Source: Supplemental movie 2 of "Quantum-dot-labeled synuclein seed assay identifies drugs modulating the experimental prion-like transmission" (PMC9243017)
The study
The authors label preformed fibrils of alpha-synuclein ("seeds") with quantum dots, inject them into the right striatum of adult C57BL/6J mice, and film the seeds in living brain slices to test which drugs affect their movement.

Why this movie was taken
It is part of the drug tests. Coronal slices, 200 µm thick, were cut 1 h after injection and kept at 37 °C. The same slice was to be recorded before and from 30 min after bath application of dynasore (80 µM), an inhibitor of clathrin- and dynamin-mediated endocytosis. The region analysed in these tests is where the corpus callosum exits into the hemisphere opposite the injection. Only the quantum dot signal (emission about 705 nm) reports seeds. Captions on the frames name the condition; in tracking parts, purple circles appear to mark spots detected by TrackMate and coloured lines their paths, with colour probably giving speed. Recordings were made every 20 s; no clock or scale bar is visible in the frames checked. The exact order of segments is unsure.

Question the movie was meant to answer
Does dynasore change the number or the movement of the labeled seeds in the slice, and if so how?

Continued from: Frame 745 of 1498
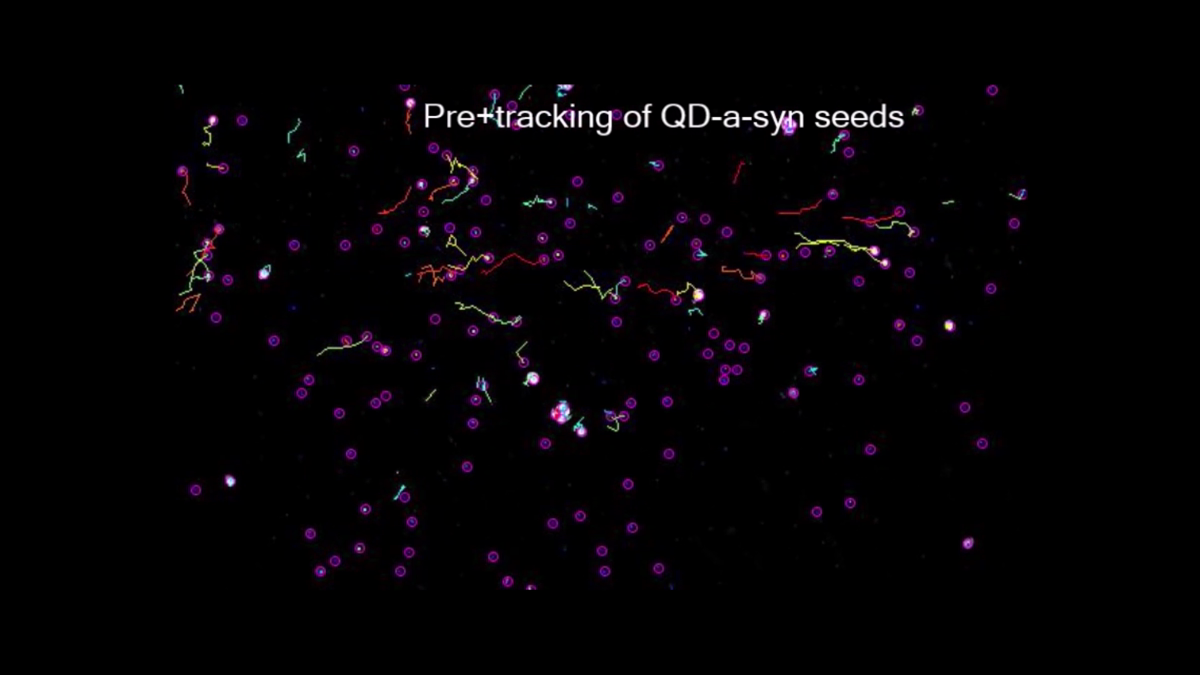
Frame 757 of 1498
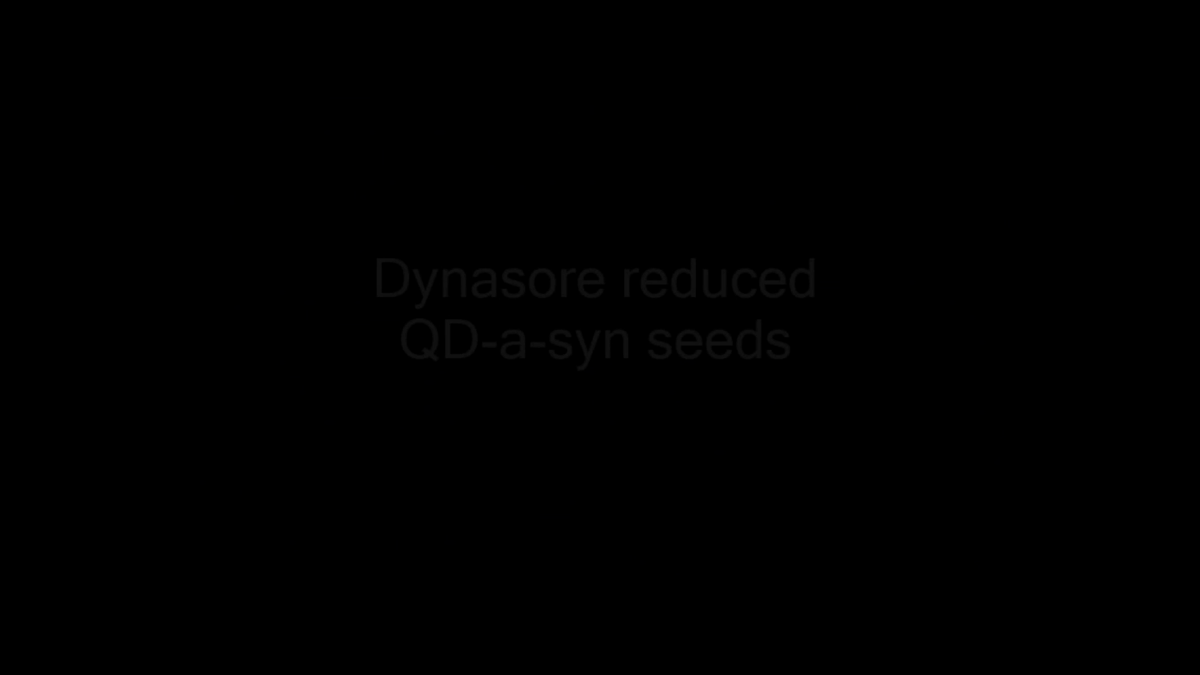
The untreated baseline ends here with the seeds unchanged in its last images, and a title card now announces that dynasore "reduced" the seeds. That wording is the authors' conclusion, and no treated tissue is visible yet.

The claim could mean fewer seeds or less movement, which are different biologically. Blocking dynamin should stall new vesicles at the membrane, but it would not directly stop motors hauling endosomes formed before the drug. If existing traffic also falls, then either movement depends on continuing uptake or the drug acts more broadly, for instance on actin, membrane cholesterol or cell health. Nor would dynasore by itself erase seeds already in the slice. A lower count could come from fewer seeds arriving, or from washout, focus drift or quantum dot fading. Any injection-driven flow would also subside with time, so the seeds could slow without any drug. An untreated slice followed equally long would be needed to separate these.

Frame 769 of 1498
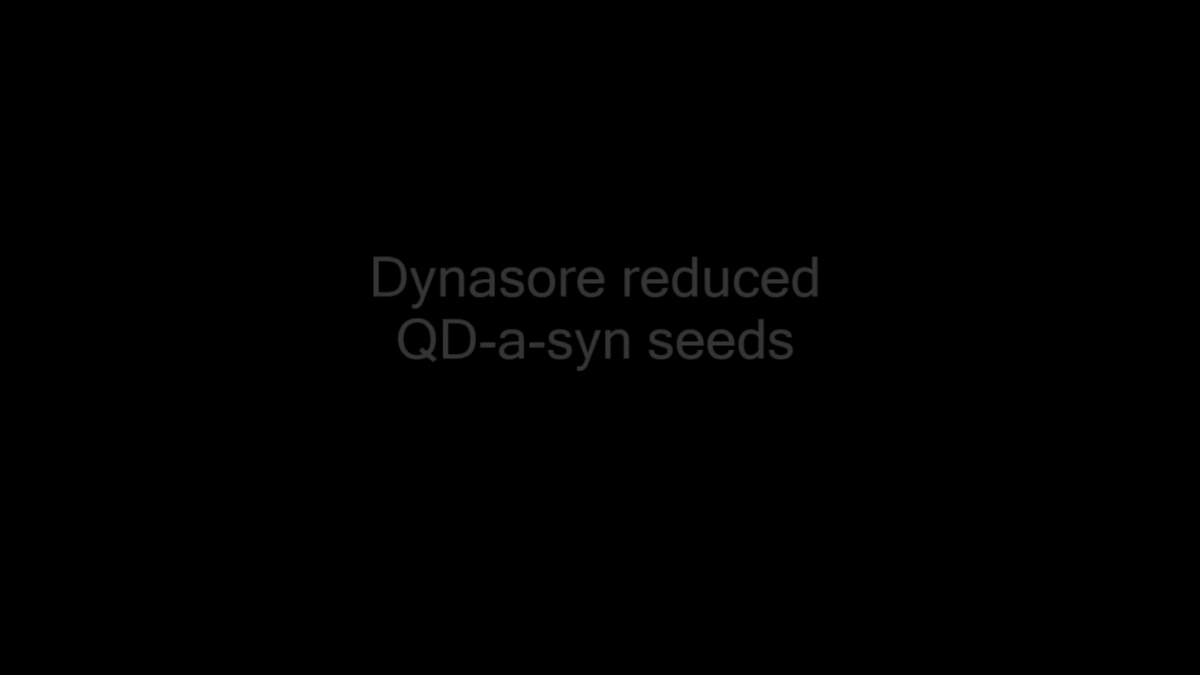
The seeds and slice stay out of view while the title card comes up, so this interval adds nothing about how dynasore acts on them.

The treated recording can still be read against the baseline in a useful way. Dynasore enters cells quickly and blocks dynamin within minutes in cultured cells, though reaching the depth of a 200 µm slice takes longer, so 30 minutes of bathing should suffice near the surface. If moving seeds depend on ongoing uptake, the steady stream along the presumed callosum should thin while the attached seeds in the striatum and cortex remain. If the attached ones vanish too, focus, washout or fading becomes more likely than blocked endocytosis. Seeds that stay visible but stop along the band would instead point to stalled transport, binding at the membrane, or flow that has died away.

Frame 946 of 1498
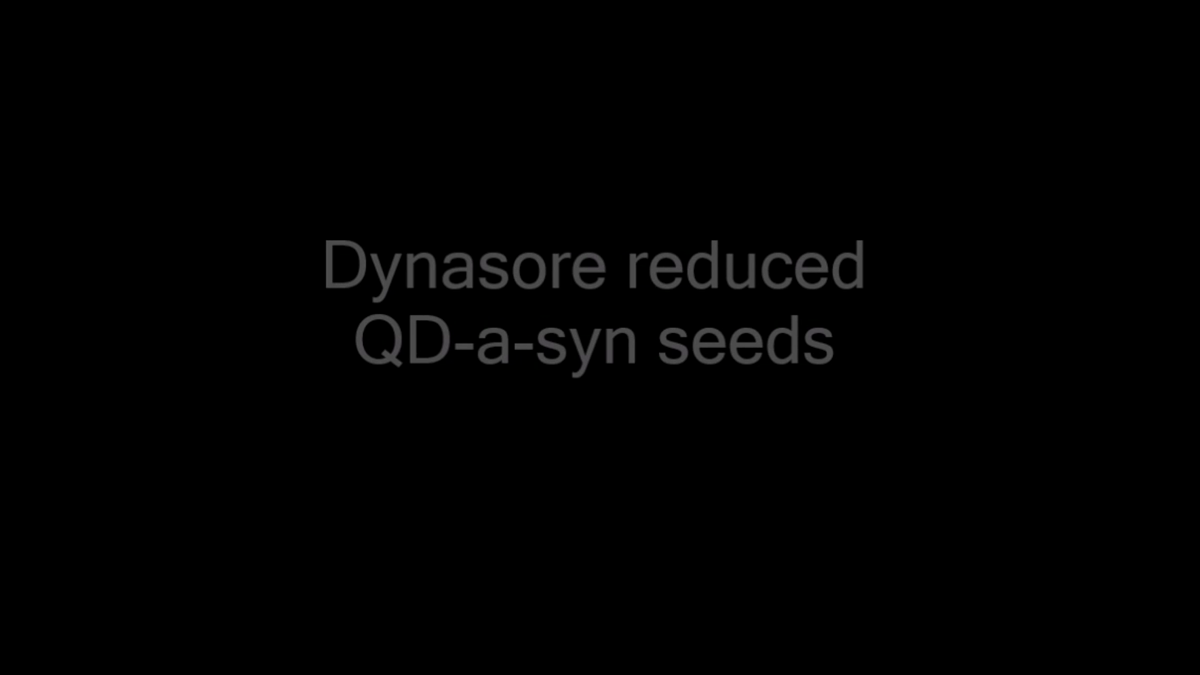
The seeds and slice stay hidden behind the title card for this whole interval, so nothing here shows whether dynasore changed seed number or movement.

One further expectation is worth setting before the treated tissue appears: the block need not be complete. In cultured cells, alpha-synuclein fibrils can enter on heparan sulfate proteoglycans of the syndecan family by a clathrin-independent, raft-dependent route (PMC6851098). That does not make the route safe from the drug, because dynasore also disturbs lipid rafts, F-actin and membrane ruffling independently of dynamin (PMC4396812), so macropinocytosis could suffer too. If the moving seeds are intracellular cargo, the traffic most likely to survive along the presumed callosum is endosomes formed earlier. Seeds carried by fluid outside the axons could also keep moving, so leftover movement alone would not identify the route. A selective loss of the moving seeds, with the attached ones still sharp and bright, would be the more informative result.

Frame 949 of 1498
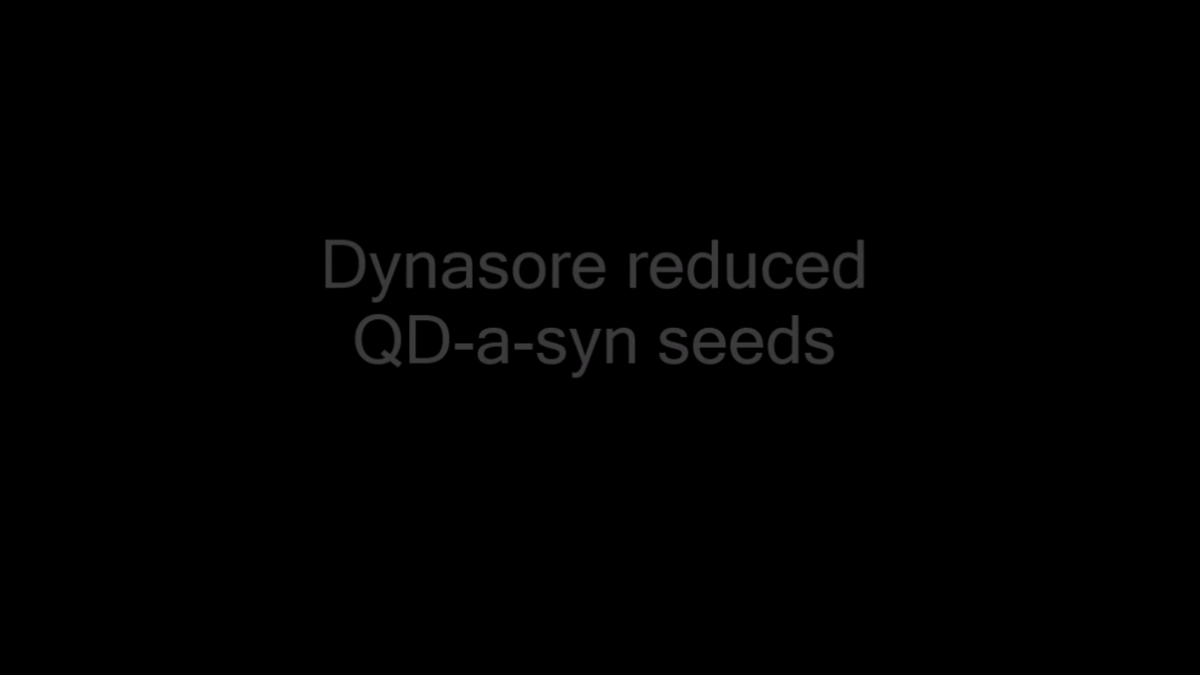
The seeds and slice are still out of view: only the title card is present, fading out, so this interval adds no evidence about seed number or movement under dynasore. The fading belongs to the card and is not a loss of quantum dot signal.

When treated tissue appears, the held seeds can serve as an internal reference. Before the drug, some seeds paused and then moved off again. If dynasore mainly blocks new uptake, seeds already inside axons should still pause and restart at their usual speeds, while fewer new ones join the stream. If it disturbs transport or cell health more broadly, the remaining travellers should themselves slow or stop. Fewer travellers at normal speed and the same number moving slowly would therefore point to different steps, although fading injection-driven flow could still mimic the second.

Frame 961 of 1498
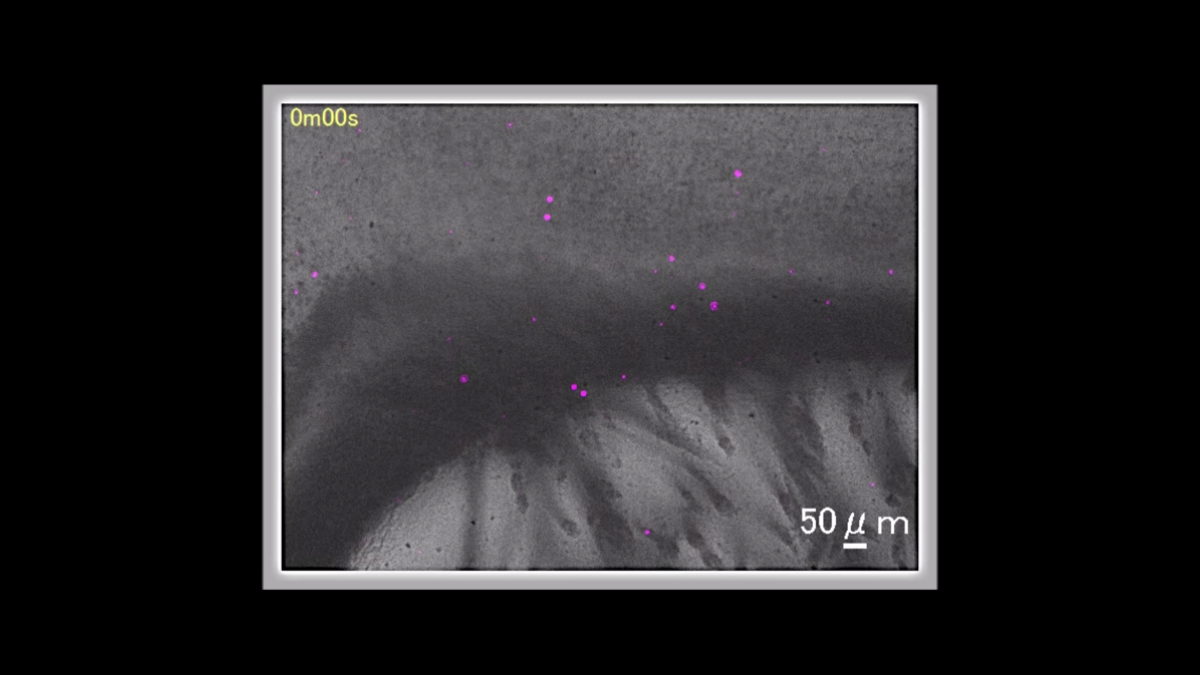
Seeds are still present in this living slice, presumably now under dynasore, although no caption confirms the condition and the clock has simply restarted at 0m00s. About two dozen quantum dot spots are scattered through the callosum, its borders and the cortex. The striatum holds one clear spot and one faint one. Both lie about 25 µm from where the held pair sat before the drug, displaced together, so they are probably the same pair.

If this is the treated slice, dynasore has not removed all seeds. Blocking dynamin should not destroy those already attached or inside cells. The callosum looks sparsely occupied, with few of the faint, small spots described at the baseline's start. That could mean fewer seeds have entered the stream, but fading and focus must be considered first. The striatal pair is itself imaged with roughly 40% less peak signal than at the end of the baseline. The cortex has also lost the sharp texture it showed through most of the baseline and looks hazy, as in the very first untreated image, so a different depth is probably in focus.

One image cannot separate travelling seeds from held ones, including the close pair at the callosum-striatum border. Whether the stream away from the midline persists is the next test.

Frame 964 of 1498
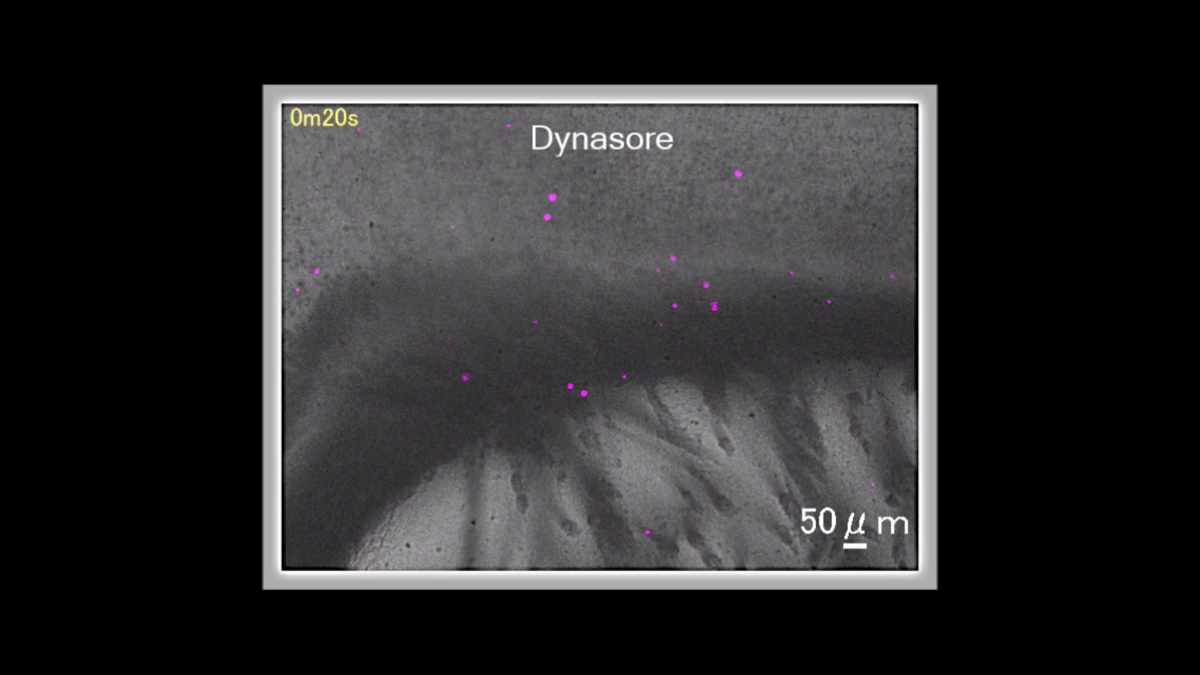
Dynasore has not arrested the seeds: the caption now confirms the treated slice, and within one 20 s interval several seeds shift while the tissue and other seeds hold still. At the callosum-cortex border a few move about 4-8 µm away from the midline (roughly 0.2-0.4 µm/s), and a cortical seed near the medial bend moves about 9 µm obliquely toward the pia. These speeds and directions overlap with the baseline, so the drug has not stopped every traveller.

Close neighbours behave differently. At the callosum-striatum border one seed moves about 8 µm toward the midline, away from a partner that stays put, and in the cortex one member of a pair advances while the other holds. Slice drift cannot explain that. Endosomes formed before the block and still hauled by motors could, but so could free seeds carried by fluid past attached ones. The striatal spots and a large cortical spot stay fixed, presumably attached.

One interval cannot show whether fewer seeds are travelling, or whether these movements persist.

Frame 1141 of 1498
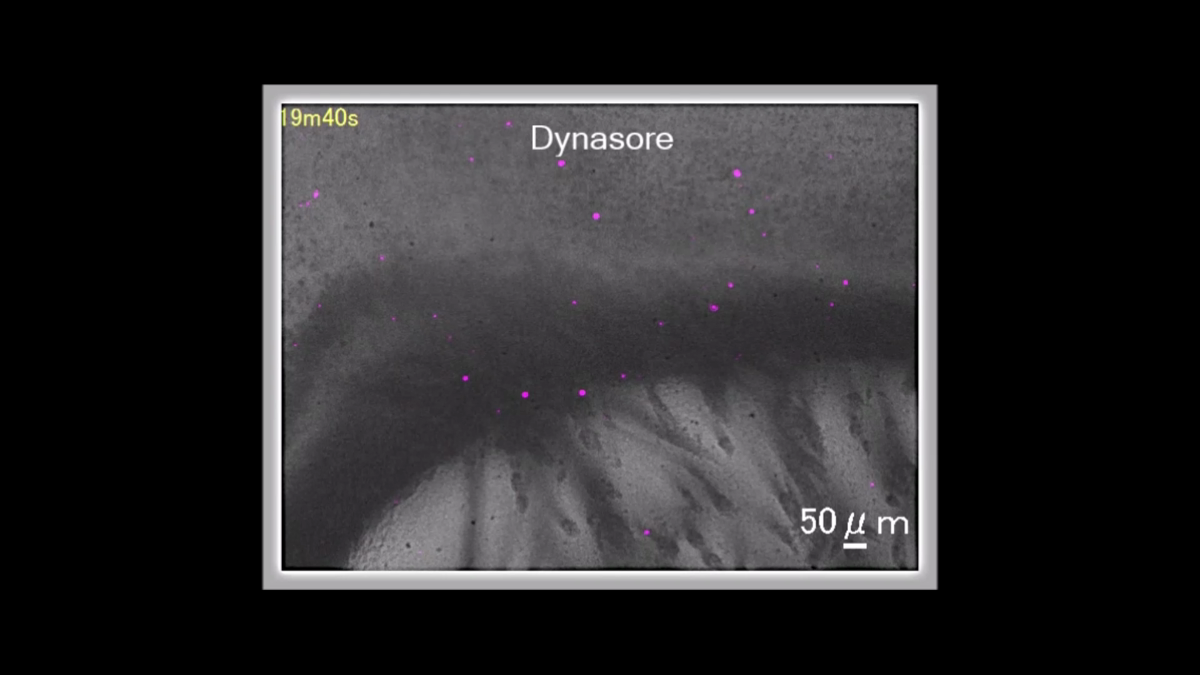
Dynasore has not stopped the seeds: several travel for nearly 20 minutes while tissue landmarks hold still. One follows the callosum-cortex border away from the midline for about 300 µm (0.26 µm/s), and two others, one large and one small, leave that border on similar oblique paths into cortex at roughly 0.2 µm/s. These routes match the baseline, but most of these seeds are slower than the untreated stream.

New seeds also arrive. In the last few minutes two small ones come up from the midline side of the callosum and round the bend at about 0.8 µm/s, covering 200 µm or more, as fast as any untreated seed measured here. Pre-existing endosomes, dynamin-independent uptake or extracellular flow could all sustain this supply.

Movement remains individual. The seed leaving its held partner at the callosum-striatum border covers about 110 µm toward the midline, against the stream, then slows to a stop, while a callosal seed speeds up and passes a stationary one. The cortical pair diverges, so the member I described as holding was only briefly still.

Seeds held in callosum, cortex and striatum keep their brightness through this recording, arguing against progressive fading or washout within it. Dynasore may still have thinned the traffic, but it has not abolished it.

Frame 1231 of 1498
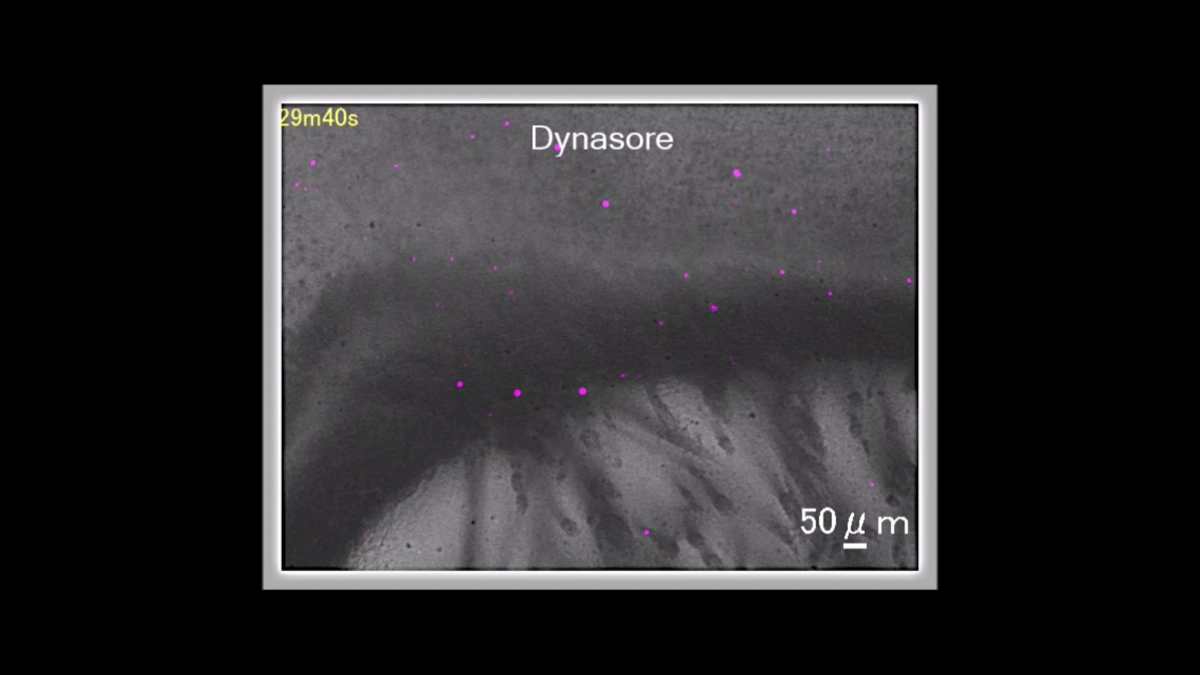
About an hour into dynasore, a stream of small seeds is still being supplied: at least four come round the medial bend and follow the callosum-cortex border away from the midline. Two small seeds, one in this stream and one farther along the border, cover about 245 µm in 10 minutes (0.4 µm/s). The last arrival is the fastest: it rises through the callosal limb from the midline side at about 1.1 µm/s for over four minutes, then slows beyond the bend. That is in the range of fast axonal transport, though fluid could do it too. One seed climbs about 200 µm into cortex, toward the pia.

Newly blocked uptake therefore does not visibly empty the route. Long-lived endosomes or incomplete inhibition could explain that, but so could extracellular flow, which the shared path and the crossing into cortex still favour. Held seeds in callosum, cortex and striatum stay put.

At the callosum-striatum border, the seed that had stopped stays still for several minutes, then shifts about 17 µm closer to the midline. A neighbour drifts toward cortex and then turns back toward striatum. Stopping thus remains reversible under the drug. Any reduction must come from matched counts or tracks; it is not obvious here.

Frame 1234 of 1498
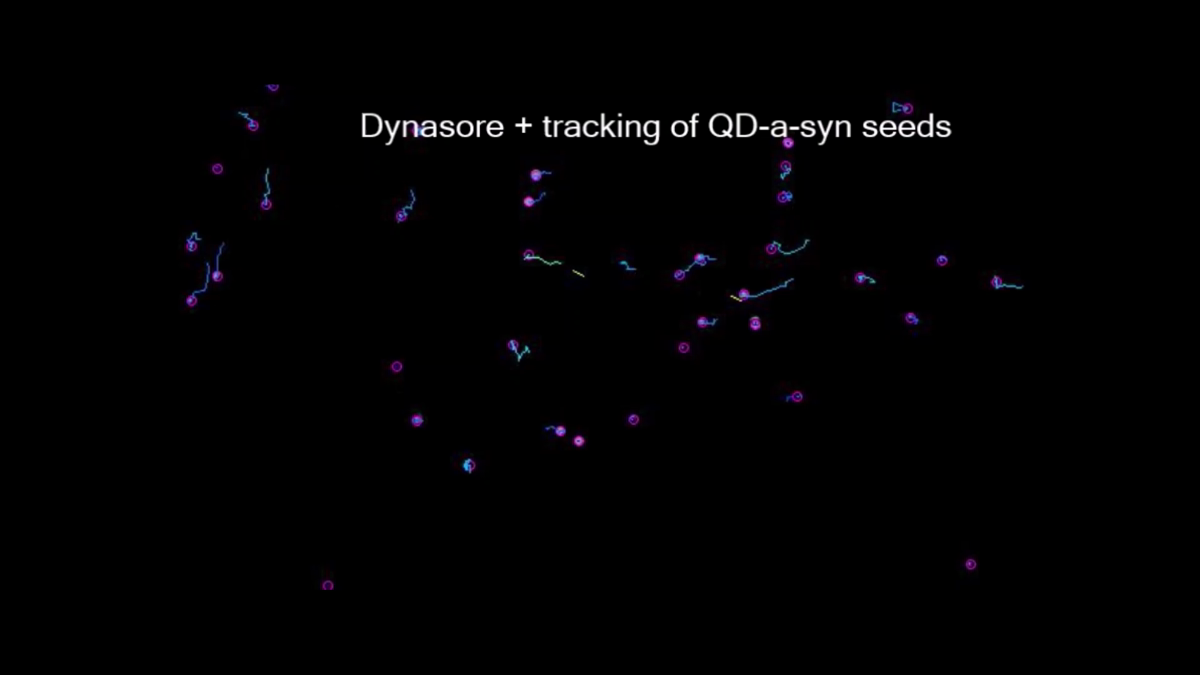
Under dynasore the seeds still split into travellers and held ones in the tracking view, which restarts at the beginning of the treated recording. The longer paths run away from the midline along the callosum-cortex border or climb toward the pia near the medial bend, as in the raw images. Most of these paths extend ahead of their seeds, so the display probably shows upcoming positions. The close pair at the callosum-striatum border fits this: one member has a short path toward the midline, and its partner has none.

The paths look shorter and more jagged than the long, straight ones described before the drug. That could mean more pausing or confinement, but the display window may be short, or tracks may break: seeds in the raw recording travelled 200-300 µm. Isolated fragments, probably the fastest detections, may be quick seeds lost between images. The roughly three dozen circles include some nearly empty ones, so they do not establish how many seeds remain.

